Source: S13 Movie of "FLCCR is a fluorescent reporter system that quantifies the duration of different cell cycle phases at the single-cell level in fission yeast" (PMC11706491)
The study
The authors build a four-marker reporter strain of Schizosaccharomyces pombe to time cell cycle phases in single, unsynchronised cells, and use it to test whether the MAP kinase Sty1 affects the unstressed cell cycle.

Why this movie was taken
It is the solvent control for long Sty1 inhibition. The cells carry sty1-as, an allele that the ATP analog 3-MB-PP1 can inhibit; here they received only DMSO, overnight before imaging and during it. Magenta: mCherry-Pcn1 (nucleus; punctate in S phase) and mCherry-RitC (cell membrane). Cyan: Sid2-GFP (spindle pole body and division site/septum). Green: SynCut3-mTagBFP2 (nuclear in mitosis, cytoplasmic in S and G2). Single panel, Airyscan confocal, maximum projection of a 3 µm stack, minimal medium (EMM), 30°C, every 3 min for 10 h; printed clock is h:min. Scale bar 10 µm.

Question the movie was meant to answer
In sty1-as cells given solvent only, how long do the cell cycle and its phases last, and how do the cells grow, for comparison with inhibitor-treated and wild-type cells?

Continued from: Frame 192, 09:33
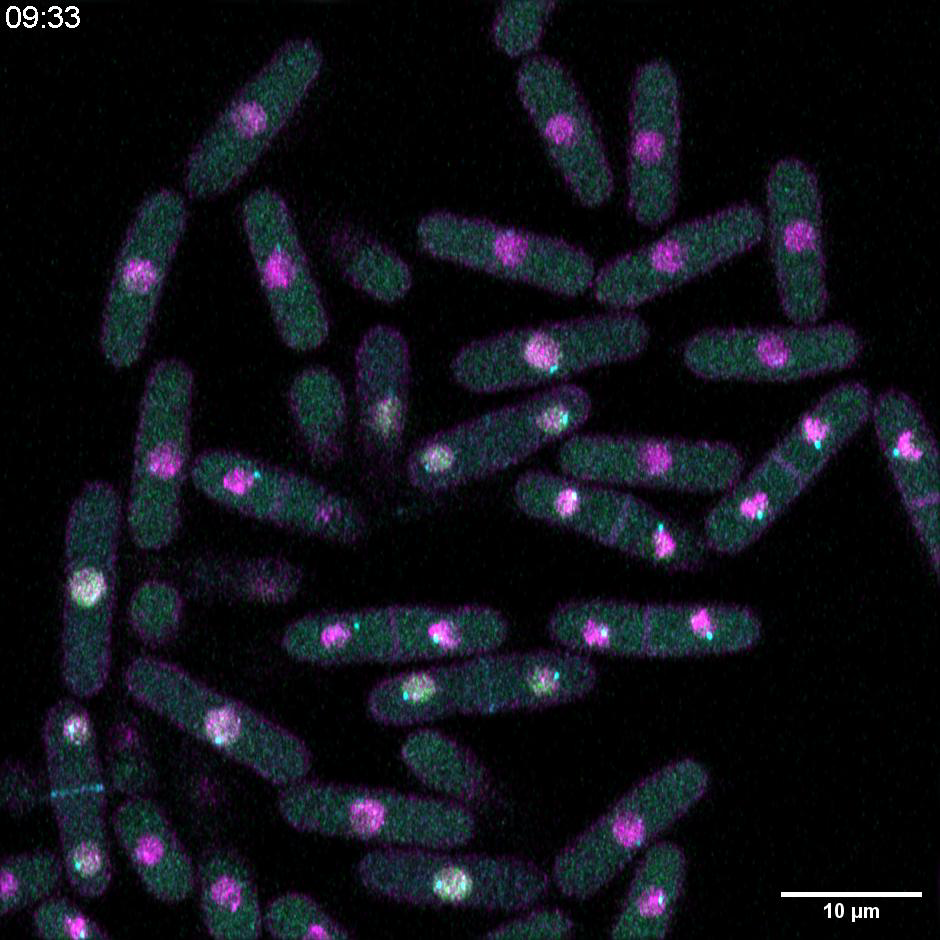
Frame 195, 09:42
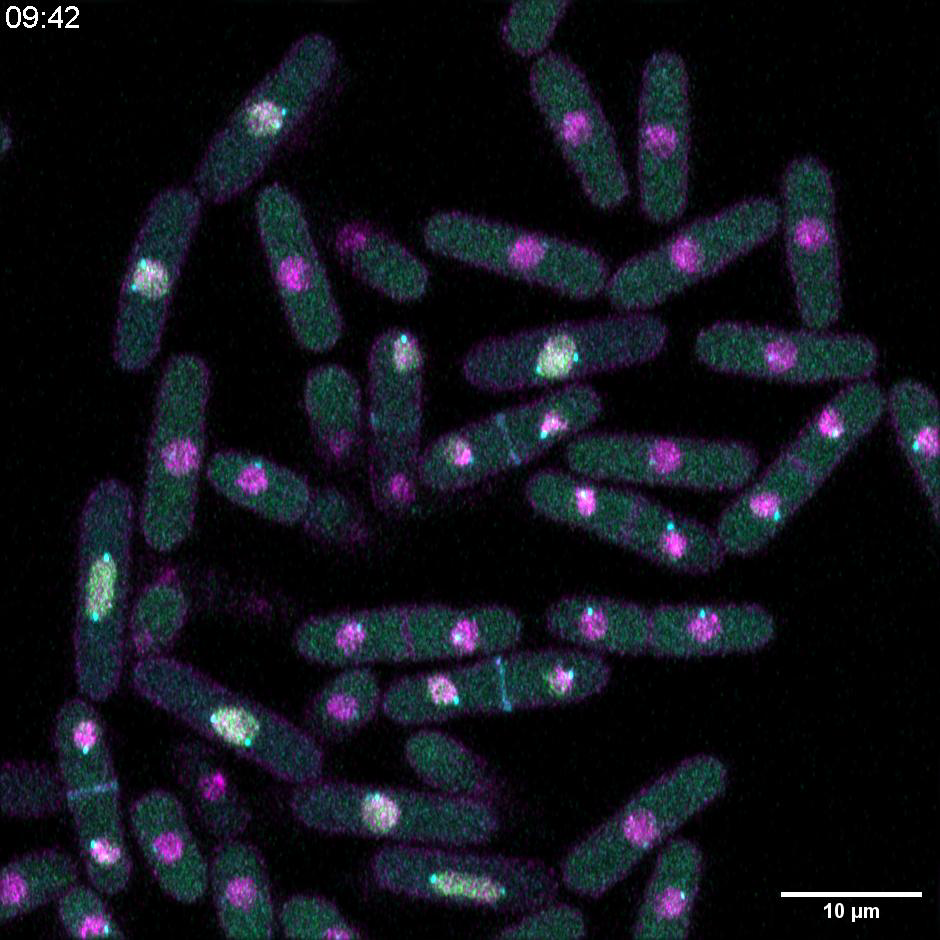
The fourth wave has now reached the upper-left cells, while those ahead of them begin anaphase. The upper-left pair and a lower cell have filled their nuclei with SynCut3 as their cytoplasm dimmed, fitting import of existing reporter as CDK1 activity probably rises. The topmost of the pair took only about 6 minutes, from 09:36.

SPB spacing suggests successive spindle stages: about 2.5–3 µm across rounded or slightly oval nuclei in the upper-central and diagonal cells, probably before anaphase, and 4–5 µm across stretched nuclei in the far-left and bottom cells, suggesting early anaphase. A tilted central cell went further: its nucleus was dumbbell-shaped at 09:36, and it now has two nuclei and Sid2 at the cortical edges.

Sid2 spanned the former 15 µm cell's middle by 09:36, and now spans that of the shorter central cell. In both, SynCut3 is leaving the nuclei. A septated left-hand cell has parted, its far daughter tilting away. Several flat upper cells remain in G2.

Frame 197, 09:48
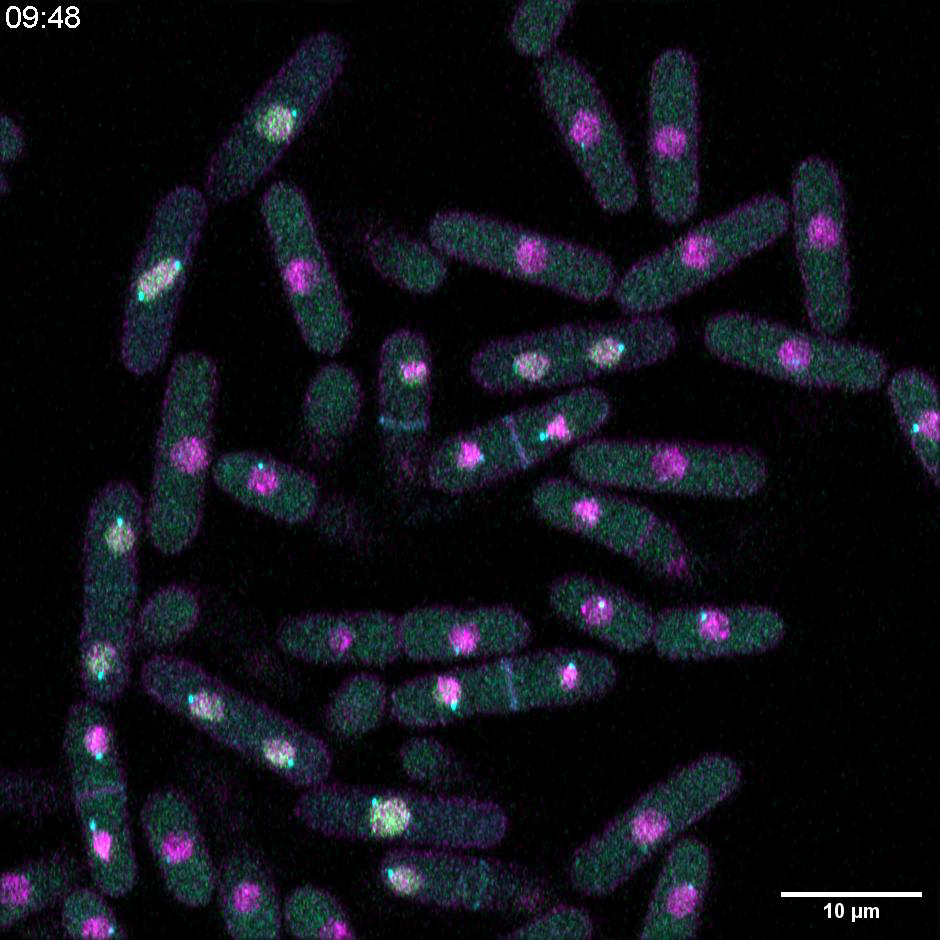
The fourth wave moves from early anaphase into cytokinesis while its older members split. Three cells divided their nuclei: the far-left and bottom cells by 09:45, the upper-central one by 09:48, along with the diagonal cell. The far-left cell's SPBs moved from about 4.5 to 11 µm apart, and the diagonal cell's from 3 to over 8 µm, again about 1 µm per minute, fitting spindle elongation. The bottom cell already has faint Sid2 at its division site, within about 3 minutes of its divided nuclei appearing. The lower of the upper-left pair has just entered anaphase, its nucleus stretched between SPBs about 3.5 µm apart; the upper one still has a round, SynCut3-filled nucleus. A lower cell has only now resolved two SPBs, about 2 µm apart.

In the tilted central cell, Sid2 grew from cortical edges to a full band by 09:45, and SynCut3 has since left its visible nucleus, consistent with CDK1 activity falling as the septum closes. The lower-left cell lost Sid2 from its septum, leaving membrane.

The right-hand septated cell bent and narrowed at its junction by 09:45, suggesting separation, then both halves left the imaged stack, probably by tilting. The two end-to-end pairs have also parted. Flat upper cells remain in G2.

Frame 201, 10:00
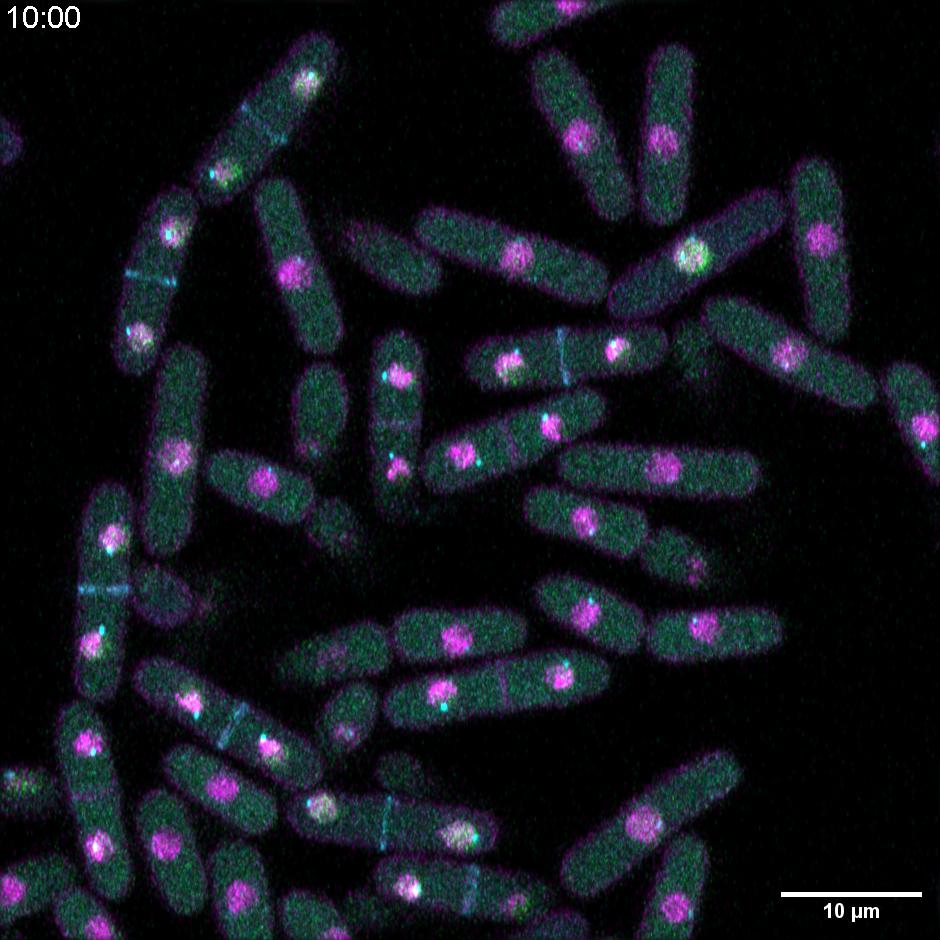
The movie ends with most of the fourth wave's mitotic cells in cytokinesis, and a new cell entering behind them. The lower cell went from closely spaced SPBs to a dumbbell nucleus by 09:54 and two nuclei by 09:57. It now has Sid2 across its middle, and its nuclei lie about 10 µm apart. The upper-left pair followed the same path; the upper member divided its nucleus by 09:54 and now has Sid2 strongest at its cortical edges.

The diagonal cell shows mitotic exit closely: Sid2 appeared medially at 09:54, and by 09:57 its lower SPB had turned from the tip toward the septum, probably moved by post-anaphase microtubules. SynCut3 then faded from its nuclei as Pcn1 brightened and clumped, fitting falling CDK1 activity before S phase.

Older septated cells lost medial Sid2. A G2 cell of about 14 µm concentrated SynCut3 from 09:57. Across the roughly 25 cells that can be followed from one nuclear division to the next, solvent-only cycles lasted 2.1–3.4 h, about 2.6 h on average. They vary mainly before strong SynCut3 accumulation, because nuclei then separate within about 12–21 minutes.

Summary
Fission yeast grow at their tips through a long G2, then commit to mitosis when CDK1 activity rises. SynCut3 enters the nucleus, SPBs separate in a closed mitosis, and Sid2 marks the division site. One cell was in early anaphase at 00:00, and its five neighbours were probably in G2. Partly synchronous waves of mitosis began at about 01:27, 02:42, 05:39 and 08:09; most profiles at 10:00 reflect division, though some cells tilted in or out.

Partial nuclear SynCut3 could come quickly or linger for about half an hour (00:15–00:42), but once it was strong, each cell followed a similar schedule. Nuclei separated within about 12–21 minutes, with SPBs parting at roughly 1 µm per minute. Sid2 appeared within about 3–10 minutes, often first at the cortex, and stayed roughly 15–25 minutes. Daughters parted about 10–15 minutes later. As SynCut3 left the nuclei, Pcn1 became bright and clumped, suggesting S phase during septation; it was more even by about 40–45 minutes after nuclear division. Growth continued through G2.

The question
Largely answered for cycle length. About 25 cells can be followed between nuclear divisions: cycles lasted 2.1–3.4 h, averaging about 2.6 h. The extremes are an upper-right cell (02:00 to 04:06) and a bottom-left cell (02:57 to 06:24). Cells born after 06:00 averaged 2.5 h, but slower ones among them had not divided by the end. From strong SynCut3 to daughter separation takes about 45–60 minutes (07:12–08:12 frames). Clumped Pcn1 suggests S phase ends within about 40 minutes of nuclear division, leaving most of the cycle as G2. G1 was not resolved. Flat G2 cells gained about 3 µm per hour and mostly divided at 14–18 µm. Tracked the same way, wild-type cells in solvent (S11) also average about 2.6 h, so the uninhibited allele shows no obvious effect on timing. Thirteen inhibitor-treated cells (S14) averaged 2.9 h, too few from single movies to establish a difference.

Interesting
1. Length did not set the order of mitotic entry: cells of 13–14 µm preceded longer neighbours, and one grew to 18–19 µm before entering (04:48). Cells may sense surface area or have noisy thresholds; the allele itself might also contribute. Fairly sure, in flat cells. Test: 3D segmentation with CDK1 reporters in sty1-as and sty1+ cells.

2. Sisters ranged from nearly in step (about 3 minutes, 03:45–04:12) to 30 minutes apart, the latter pair both about 13 µm when the first entered (03:51). Unequal inherited regulators could explain this; birth size alone is less likely for that pair. Sure of the lag, unsure of its cause. Test: lineage tracking from birth in a microfluidic device, with CDK1-regulator levels measured in both sisters.

3. SPBs led toward the tips in anaphase, then faced the septum (05:24); one turned by 09:57, just before SynCut3 faded. Post-anaphase microtubules, which grow from the division site in other work (PMC2989437), may position nuclei during mitotic exit. Sure of the turn, unsure of its cause. Test: image tubulin, then briefly depolymerise microtubules after anaphase, or use mto1-427, which lacks these arrays but keeps mitotic astral microtubules (PMC2989437).

